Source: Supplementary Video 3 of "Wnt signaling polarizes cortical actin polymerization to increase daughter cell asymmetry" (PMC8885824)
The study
The authors film divisions of the Q.p neuroblast, a cell of the Q neuroblast lineage, in living, anaesthetised L1 larvae of the worm C. elegans. They ask what sets the sizes and fates of the two daughter cells, testing the roles of the cell cortex and of signals from outside the cell.

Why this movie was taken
It is part of the basic description of the division, in what appears to be an otherwise normal animal (no mutation or treatment is given). It shows one QR.p cell, the Q.p cell on the right side of the animal. Magenta is mCherry, marking both the plasma membrane (myristoylation signal) and the chromosomes (histone H2B). Green is GFP-tagged CMD-1, marking centrosomes. Single panel, spinning-disk confocal, 100x objective, one frame every 30 s; the printed clock runs from 0.0 to 4.0 min over 9 frames. There is no scale bar in the frames shown, and the anterior and posterior sides are not labelled.

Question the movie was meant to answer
How do the outline of the cell and the membrane on each side of the division plane change, if at all, during division, and where are the centrosomes?

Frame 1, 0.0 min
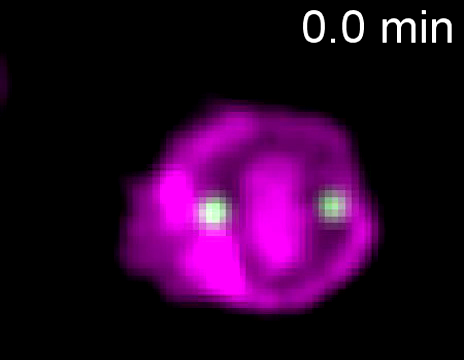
The QR.p neuroblast is at or near metaphase, with its spindle assembled and no furrow yet. Its condensed chromosomes, marked by H2B, form a plate across the spindle axis, and the two CMD-1-marked centrosomes sit on opposite sides at roughly equal distances from it.

QR.p normally divides unequally: in earlier lineage work, the larger anterior daughter, Q.pa, goes on to make neurons, while the smaller posterior daughter, Q.pp, dies by apoptosis [PMC11125515]. Daughter size depends on where the furrow cuts, which the spindle helps set, and on how the actomyosin cortex and membrane behave on each side. Myristoylated mCherry reports that membrane, so the movie can test whether spindle position alone accounts for the sizes or whether one side also expands or shrinks.

How far the spindle is displaced is uncertain. One centrosome lies close to a smooth, thin membrane; beyond the other lie two very bright patches and then a dimmer, irregular extension, probably folded membrane or a remnant of the migratory protrusion, though an overlapping neighbour is possible. Counting everything, the plate leaves about 1.5 times more projected area on that roomier side; leaving out the dim extension, only about 1.3 times. In the left-side homologue QL.p, the two halves are nearly equal in volume at metaphase [PMC12322191], so much of the final inequality may still have to develop. If this cell follows the usual polarity, the roomier side would be anterior, but the axis is unlabelled.

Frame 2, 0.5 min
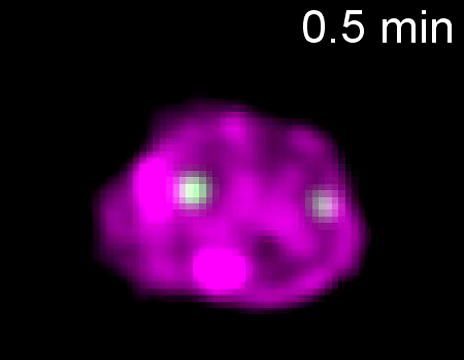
QR.p has probably just entered anaphase. The single dense H2B plate has given way to two looser, dimmer bands between the centrosomes, as expected when cohesin is cleaved and sister chromatids start toward opposite poles. The gap between the bands is still incomplete, so chromatid separation is only beginning, although a tilted or defocused plate could look similar.

The spindle is lengthening too: the CMD-1-marked centrosomes are about a tenth farther apart, and their axis has tilted by roughly ten degrees. Sliding of midzone microtubules, cortical pulling by dynein, or both could drive this, but the movie cannot separate them. One centrosome is still close to the smooth membrane with more mCherry-marked material beyond the other, so the division of area between the two sides has not visibly changed.

The membrane on the roomier side reaches farther outward, but the opposite edge has shifted the same way, so much of this is whole-cell displacement rather than clear expansion. A shallow dip on one flank near the midzone might be the first furrowing, but no definite cleavage furrow is visible.

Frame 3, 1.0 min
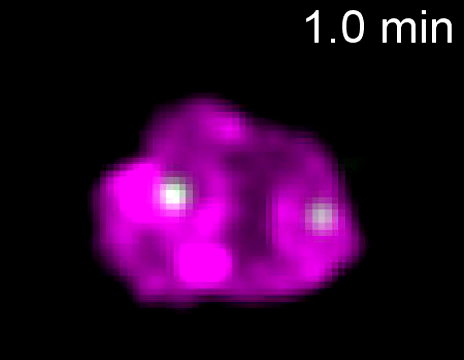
QR.p is now clearly in anaphase, which supports the earlier tentative reading. The two H2B bands have moved well apart, with a dark midzone between them, and each now sits closer to its own CMD-1-marked centrosome. The chromosomes are therefore moving poleward (anaphase A) while the spindle also lengthens by about a seventh (anaphase B), faster than in the previous interval.

The lengthening is lopsided. The centrosome on the roomier side moves outward, while the other hardly advances and keeps its place near the smooth membrane. That pole may already be close to the cortex with little room to move, or cortical pulling may be stronger on the roomier side. The midzone lies nearer the smooth side's outer edge, predicting a smaller daughter there.

The cell itself has not lengthened, so the spindle is extending within a nearly constant outline. At the roomier pole the bright patch has spread into the once-dim extension, but the edge there hardly advances; a focus change could contribute to the brightening. One flank of the roomier side instead starts to bulge gently beside the persistent dip, the first local change in outline. There is still no definite furrow.

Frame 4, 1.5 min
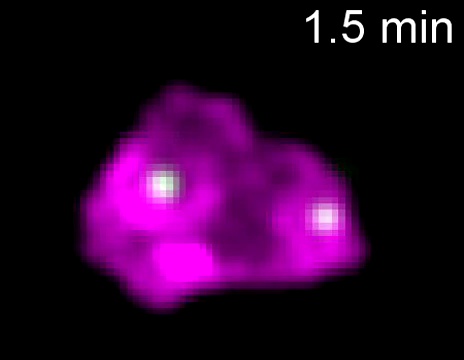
QR.p is probably starting cytokinesis. The shallow dip on one flank has sharpened into a notch at the midzone, and the opposite flank has drawn in on the smooth side, leaving a step. This fits RhoA-driven actomyosin contraction positioned by the anaphase spindle, though no actin or myosin is labelled. The notch lies near the midpoint between the centrosomes, off the cell's centre toward the smooth side, as expected if the midzone places it.

The two sides now change differently. On the roomier side, membrane bulges outward at the pole and on both flanks, while the smooth side narrows. Cytoplasm may be pushed toward a softer cortex, the roomier membrane may be unfolding, or actin assembly may push it out: in a companion recording from the same study, F-actin in QR.p is concentrated on the side that forms the larger daughter. A focus shift could exaggerate any of these.

Spindle elongation continues by about another tenth, again mostly through outward movement of the roomier-side centrosome. The H2B masses travel with their poles, and the one on that side seems to curve around its centrosome, as in late anaphase.

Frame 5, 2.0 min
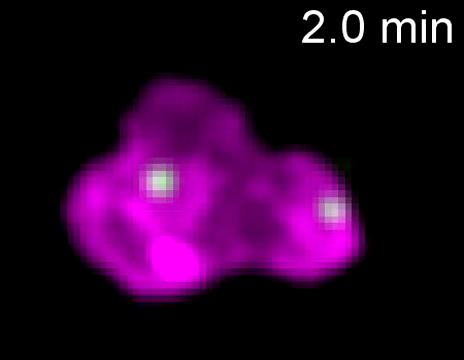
QR.p is now clearly in cytokinesis, confirming the tentative reading at 1.5 min. The furrow has become two-sided: the notch has deepened and the formerly flat opposite flank has turned concave, narrowing the waist by perhaps a sixth. This fits a closing actomyosin ring. The waist lies near the midpoint between the CMD-1-marked centrosomes but off the cell's centre, so the smooth side is becoming a smaller, rounded lobe.

The roomier side keeps expanding at its pole and along the notched flank, where the membrane forms a broad bulge. A dim pocket, probably cytoplasm, now lies between the bulging polar membrane and the bright interior signal. The smooth side's outer edge barely moves while its flanks draw in. Split midway between the centrosomes, the two sides' projected areas go from about 1.9:1 to 2.3:1 in this interval, so the inequality is being built during furrowing and not only by where the spindle began, although cytoplasmic flow between the sides is not directly seen.

Spindle elongation slows to about 5%. This time the smooth-side centrosome moves outward more, ending nearer its membrane, so the earlier lopsidedness was not fixed.

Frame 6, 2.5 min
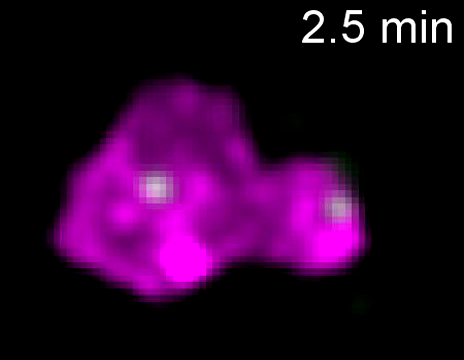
QR.p's cytokinetic ring is still closing and its two prospective daughters are becoming more unequal. The waist has narrowed by roughly another sixth, with both flanks drawn in, but a broad bridge of cytoplasm still joins the lobes.

The roomier lobe widens at its pole, and the indentation between that pole and the flank bulge has largely filled, giving one smoother, taut-looking outline. The smaller lobe becomes about a tenth narrower across the spindle axis, while its outer edge barely moves. Ring closure and cortical tension on the small side could be driving cytoplasm into a softer cortex opposite, though unfolding membrane or a focus change could also contribute.

The spindle lengthens by only about 5%, now shared almost equally between the two centrosomes, and the smooth-side one stays close to its membrane. H2B signal beside that pole looks more compact. Both CMD-1 spots are dimmer; this might reflect centrosome disassembly at mitotic exit, but focus or bleaching could explain it.

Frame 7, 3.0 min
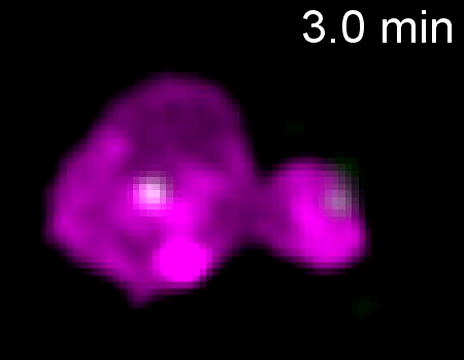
QR.p's cytokinetic ring is closing faster: the waist has lost roughly a third of its width in 30 s, compared with about a sixth in each of the two previous intervals. Both flanks draw in, leaving a short, dim neck that still joins the two prospective daughters, so abscission has not occurred.

The larger lobe keeps expanding modestly, pushing its polar membrane outward and rounding its flank bulge into a smooth dome over dim cytoplasm. The smaller lobe keeps its outer edge but rounds up as the furrow cuts into its inner side. Cytoplasm squeezed out by the ring could be inflating the larger side, though no flow is visible.

Spindle elongation has nearly stopped, with the centrosomes only about 2% farther apart, so the late shape change comes mainly from the cortex. CMD-1 fades further at the smaller lobe's centrosome but holds at the other, which weakens the idea of shared disassembly or bleaching; local focus is a likely alternative.

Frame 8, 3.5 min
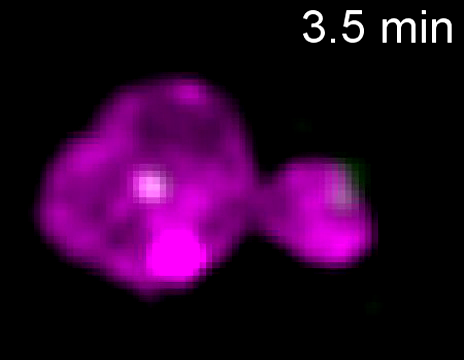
QR.p's cytokinetic ring keeps closing, though probably more slowly: the waist loses roughly a fifth of its width, compared with about a third in the previous interval. The neck is short and still carries dim signal, so the two prospective daughters appear connected and abscission is not yet visible.

The larger lobe now expands mainly at its pole. Its membrane swells outward there into a rounded shoulder, leaving a shallow crease against the flank dome, which has stopped growing. Expansion has thus moved from one patch of membrane to another, as expected if pressure from the closing ring pushes on locally weaker cortex. The pointed tip on the opposite flank shortens at the same time, so membrane may also be redistributing as the lobe rounds up.

The smaller lobe shifts slightly outward without clearly growing. The centrosomes separate by only about 3%, and the one in the smaller lobe stays against its outer membrane, so spindle elongation explains little of the polar swelling.

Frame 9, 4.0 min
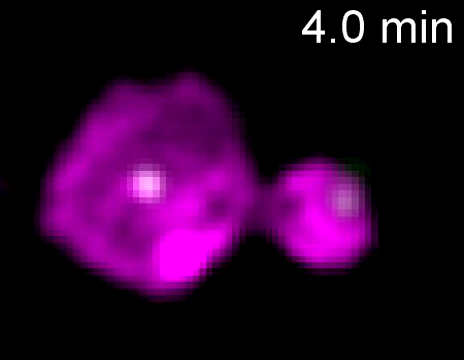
QR.p's two prospective daughters now change shape more than size, while the cytokinetic ring keeps closing. The waist loses roughly another sixth of its width, a fractional rate similar to the previous interval, leaving a thin neck that looks dimmer but still continuous, so abscission is not visible. The ring may be approaching the midbody remnant of the spindle; blur would hide how thin the neck really is.

In the larger lobe, the crease between polar shoulder and flank dome fills in. The shoulder retreats slightly and two low bumps with a dip between them replace the smooth dome, so membrane and cytoplasm are probably redistributing rather than adding volume. This suggests that the swelling at 3.5 min was partly local and transient. The smaller lobe becomes rounder, with bright signal, probably H2B plus membrane, curving around its centrosome.

The CMD-1-marked centrosomes separate by only about 3%, one well inside the larger lobe and one near the smaller lobe's outer membrane. Over the movie the furrow formed near the middle of the spindle, and most of the inequality appeared after anaphase began: the projected areas on either side of the spindle midpoint went from about 1.5:1 to 3.2:1. Daughter fates are not shown.

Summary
QR.p divides unequally mainly through opposite changes on its two sides during anaphase and cytokinesis. At 0.0 min its H2B plate lay midway between two centrosomes, with about 1.3 to 1.5 times more projected area on one side, depending on whether a dim extension belongs to QR.p. Sister chromatids probably began separating at 0.5 min and were clearly apart at 1.0. The spindle lengthened fastest until about 1.5 min, ending roughly two-thirds longer than at the start.

Furrowing probably began at 1.5 min and was two-sided by 2.0. As the furrow closed, one lobe swelled at its flank and pole while the other narrowed and rounded up. Ring closure was fastest around 3.0 min and continued more slowly to 4.0, leaving a thin, dim neck. What drives the swelling is not imaged. Cytoplasm pushed toward softer cortex is possible, but NMY-2 is reported not to be asymmetric in Q.p [PMC11125515]. Companion recordings from the same study favour a part for branched actin: F-actin concentrates on the larger-daughter side of QR.p, and a *wve-1* knockout QR.p splits into similar-sized lobes. In earlier lineage work the small daughter dies; no death is shown here.

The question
Largely answered for outline. The two sides change in opposite ways. The future larger side bulges at its flank from 1.0 to 2.0 min, then rounds and expands toward its pole by 3.5. The other side keeps a nearly fixed outer edge but narrows across the spindle axis, ending with roughly a quarter of the larger lobe's projected area at 4.0. Split at the spindle midpoint, the area ratio stays near 1.5 until 1.0 min, then climbs to about 3.2. Metaphase spindle position alone therefore does not easily account for the inequality. This resembles QL.p, whose halves have a volume ratio of about 1.15 at metaphase and whose daughters reach about 3.3 [PMC12322191].

The centrosomes flank the plate at 0.0 min; by 2.0–4.0 one lies well inside the larger lobe and the other near the smaller lobe's outer membrane. The smaller lobe is presumably posterior, by the known lineage, but the axis is unlabelled. The movie cannot settle true volume, membrane addition versus unfolding, or cause, and it shows one cell.

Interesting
1. *Off-axis swelling.* The larger side first bulges on one flank beside the furrow, not at its pole. Cortex there may be locally weak, actin may push there, or neighbouring tissue may press less. Confidence in the bulge is high, in the cause low. Image NMY-2, ARX-2 and F-actin together, and cut the cortex or nearby tissue by laser.

2. *An inherited bright body.* From 0.5 min a compact mCherry mass stays near one flank of the larger lobe, opposite the bulge, keeping nearly the same place relative to that lobe's centrosome; a bright patch lies there already at 0.0. A second mass at the larger pole disperses by 2.0. Similar puncta appear on the same side in a companion lineage recording, so a vesicular store or folded membrane is more likely than chromatin. Its persistence is fairly certain, its identity not. Separate H2B and membrane colours, and add endosome and lysosome markers.

3. *Unequal CMD-1.* The smaller lobe's centrosome is dimmer at 0.0–1.0 min, nearly matches its partner at 1.5, then falls to about half at 3.0–4.0 and looks more diffuse. That recovery points to focus as a large part, and faint GFP signal reaching past the lobe's edge adds to it; a real difference in centrosome maturation or disassembly remains possible, with low confidence. Measure CMD-1 and γ-tubulin in full z-stacks across many cells.

